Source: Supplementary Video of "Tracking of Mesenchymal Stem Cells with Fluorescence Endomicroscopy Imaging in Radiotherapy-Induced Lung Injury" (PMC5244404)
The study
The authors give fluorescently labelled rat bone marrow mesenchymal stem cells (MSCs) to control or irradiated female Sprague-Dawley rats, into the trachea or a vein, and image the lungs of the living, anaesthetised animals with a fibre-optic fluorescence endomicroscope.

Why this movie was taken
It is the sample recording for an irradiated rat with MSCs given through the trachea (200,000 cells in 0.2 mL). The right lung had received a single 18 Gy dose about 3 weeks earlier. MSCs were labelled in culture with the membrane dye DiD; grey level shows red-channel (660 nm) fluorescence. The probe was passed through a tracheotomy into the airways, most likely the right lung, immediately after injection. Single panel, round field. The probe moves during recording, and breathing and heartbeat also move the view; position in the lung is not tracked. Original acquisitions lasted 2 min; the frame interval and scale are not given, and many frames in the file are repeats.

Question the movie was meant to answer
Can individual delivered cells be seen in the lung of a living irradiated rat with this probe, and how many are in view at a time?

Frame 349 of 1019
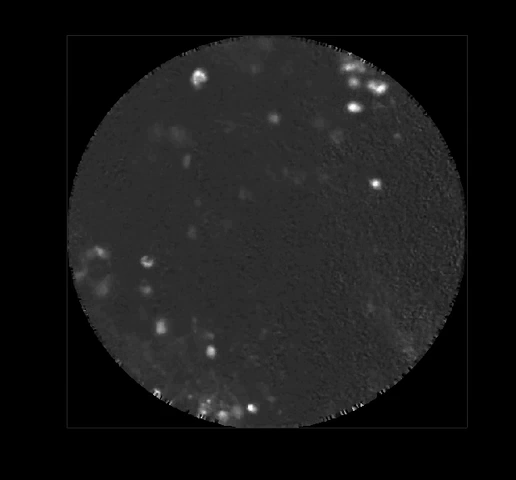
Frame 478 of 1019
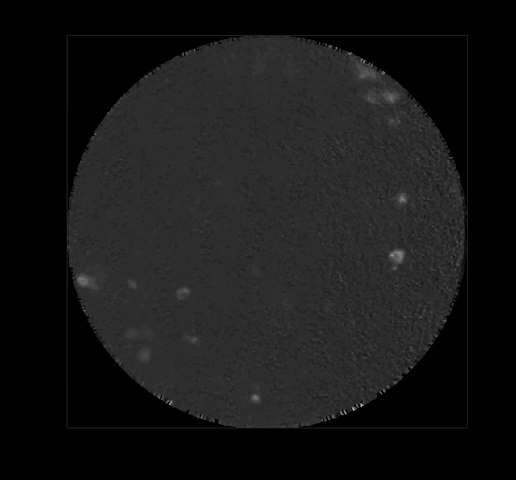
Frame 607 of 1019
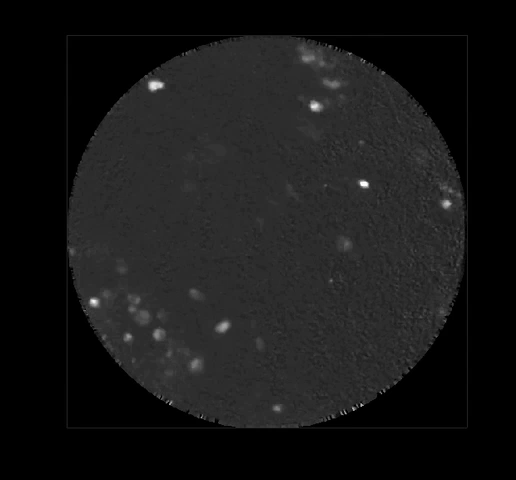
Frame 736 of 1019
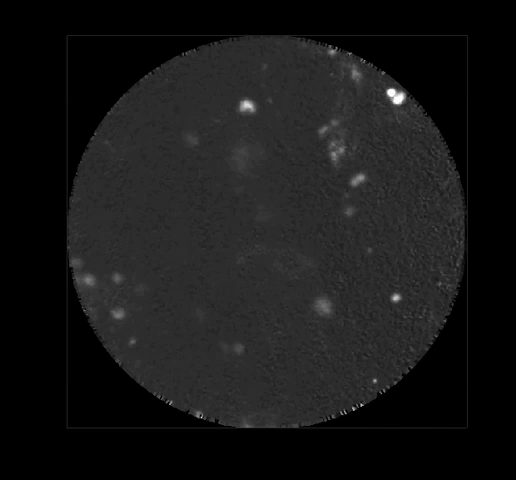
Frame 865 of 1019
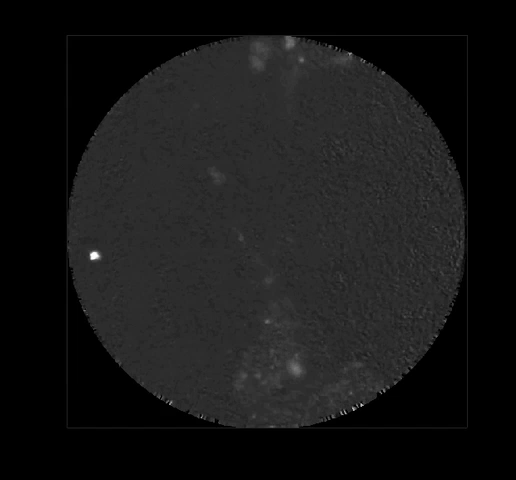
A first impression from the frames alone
Delivered MSCs form a held population and a mobile one that can switch between loose and caught. Most bodies keep their order through many swings, but a large round body crosses the field in two leaps (359-379), a ring-like body tumbles and is then partly caught near the clump (529-603), and saturated bodies streak past when the layer is out of view (837-863). The round body then keeps changing its distance from the single cell until about 611, but holds a steadier spacing at 640-698, suggesting it has been caught again. Fluid transport is the likely cause, as crawling is too slow. How readily cells are released and caught could decide how many are cleared or carried deeper. Identities across jumps are uncertain.

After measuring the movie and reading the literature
Some delivered stem cells float; most stay put
In one film of an injured rat lung just after stem cells were put in, most glowing bodies kept a pattern that moved with the tissue, but a few moved on their own, and one that had been moving with the tissue leapt across the view between two viewed frames; that such bodies are later caught again was not shown.

Stem cells had just been put into the trachea in 0.2 mL of saline while a fibre probe filmed the airway. Some cells should have settled and others should still be afloat. This one movie shows both, but not convincingly the traffic between them. What could not be tested is recapture: there is no second movie, and alternate frames were unavailable.

The settled part is a clump at upper right, a single cell below it and scattered others. Their arrangement stretches but persists. Over 27 measured steps, the single cell never shifted more than 23 px against the clump.

Against this, one large round body stands out. From frame 205 to 359 it moves sideways with the layer. Between 359 and 361 it vanishes at upper left and a body of the same size appears at centre, a relative step of 189 px; its other 37 measured steps are 27 px or less. Afterwards it hardly follows the layer sideways (slope 0.15, n=8). If it is the same body, this is one release event. A second, less secure leap follows at 377-379. A ring-like body swings 1.67 times as far as the single cell in 10 of 10 frames at 569-587, though including the next frame weakens the match (r=0.99 to 0.91). Two clear streaks (567, 853) and one weak one (857), out of 510 frames, show bodies moving during a single scan. Crawling is excluded by speed; fluid, breathing and probe motion are inferred causes.

Capture is not shown. The bright cell at the clump's foot was there before the ring body came near. The round body's vertical gap to the single cell first follows the swing (39 +/- 11 px, then 69 +/- 8) and later steadies at 115 +/- 5 px in 32 of 33 frames. That steadying is real and not due to smaller swings, but the sideways gap still follows the layer, two trackers disagree around 605-630, and identity is assumed. Sticking to the probe, folds at different depth or a mucus tether remain possible.

The paper says cells come and go with breathing and heartbeat and cannot be followed singly. Its figures, all viewed, show stills, counts and histology. The nearest other paper opened shows marrow cells trapped in lung vessels, without airway motion.

So a few bodies in one rat were loose beside a held majority, an ordinary outcome of fresh liquid delivery. Its use is a caution: counts made immediately include bodies that move independently and need not be retained. Exchange between the two states needs full-rate film, a still probe and more animals.

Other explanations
1. Different bodies entering and leaving focus. For: half the frames are undecoded; the body dims in the second leap; the paper says cells cannot be followed individually. Against: disappearance and appearance coincide at 359-361 with matching area, and single-frame streaks show true speed. About 20% for the first leap, 25% for the second; under 5% for all the motion.
2. Sticking to the probe face. For: after the first leap the body hardly follows the layer sideways (slope 0.15, n=8; 0.41 from hand-read steps). Against: before the leap it does follow it (slopes 0.79 and 1.17), and at 361-377 its y still correlates with the layer (0.70). About 20% for 361-377: release from tissue and temporary capture by glass, not lung.
3. One deforming layer with folds at different depths. For: the gap to S follows swing phase at 379-455. About 45% for that interval. Against: a 189 px relative step against a held maximum of 23.
4. A mucus tether giving reversible swings of the ring body: about 25%; not separable from sloshing fluid.
5. Scan or video artefact: about 3%; neighbours stay compact in 567 while one body is stretched.
6. Crawling: under 1%.

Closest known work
Nearest opened: PMC5244404 (source, read in full): same movie; variation attributed to region, breathing and heartbeat. New here: separate motion of individual bodies measured against the held pattern.
PMC3534291 (opened by keyword): marrow stromal cells trapped in mouse lungs after central venous injection, seen by endomicroscopy on resected specimens. Same cell type, tool and idea of retention; vascular, no airway motion in the passages returned.
PMC5019474 (opened by keyword): probe endomicroscopy of stem cells in colon tumours; no loose cells in the passages returned.
PMC4237912 (opened by keyword): labelled bacteria in mouse alveoli; uptake, not transport.
PMC6818804 and PMC9942179 (not opened, abstract openings only): liquid instilled in rat lungs; cells delivered in liquid to ex vivo lungs at organ scale.
Eight searches found no paper measuring loose and held instilled cells at cell scale in a breathing lung; they covered titles and abstracts of open papers only.

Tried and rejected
Automatic loose/held classing by one translation: residuals too broad (median 11, 95th percentile 55, 99th 102 px, n=844). A left-side held reference was lost in too many frames. The first track at 631-709 returned nothing and was redone. Even frames could not be viewed. Rejected: 'ring caught at clump' (0 captures shown); 'round body was the only large body' across 321-377 (true in 13 of 29 frames; in 11 of 12 at 355-377); 'shrinking layer motion' as the cause of the steady gap (swing did not shrink); 'fixed in the field before 359' (it moved with the layer). Speed from scan stretching was not used because scan direction is unknown.

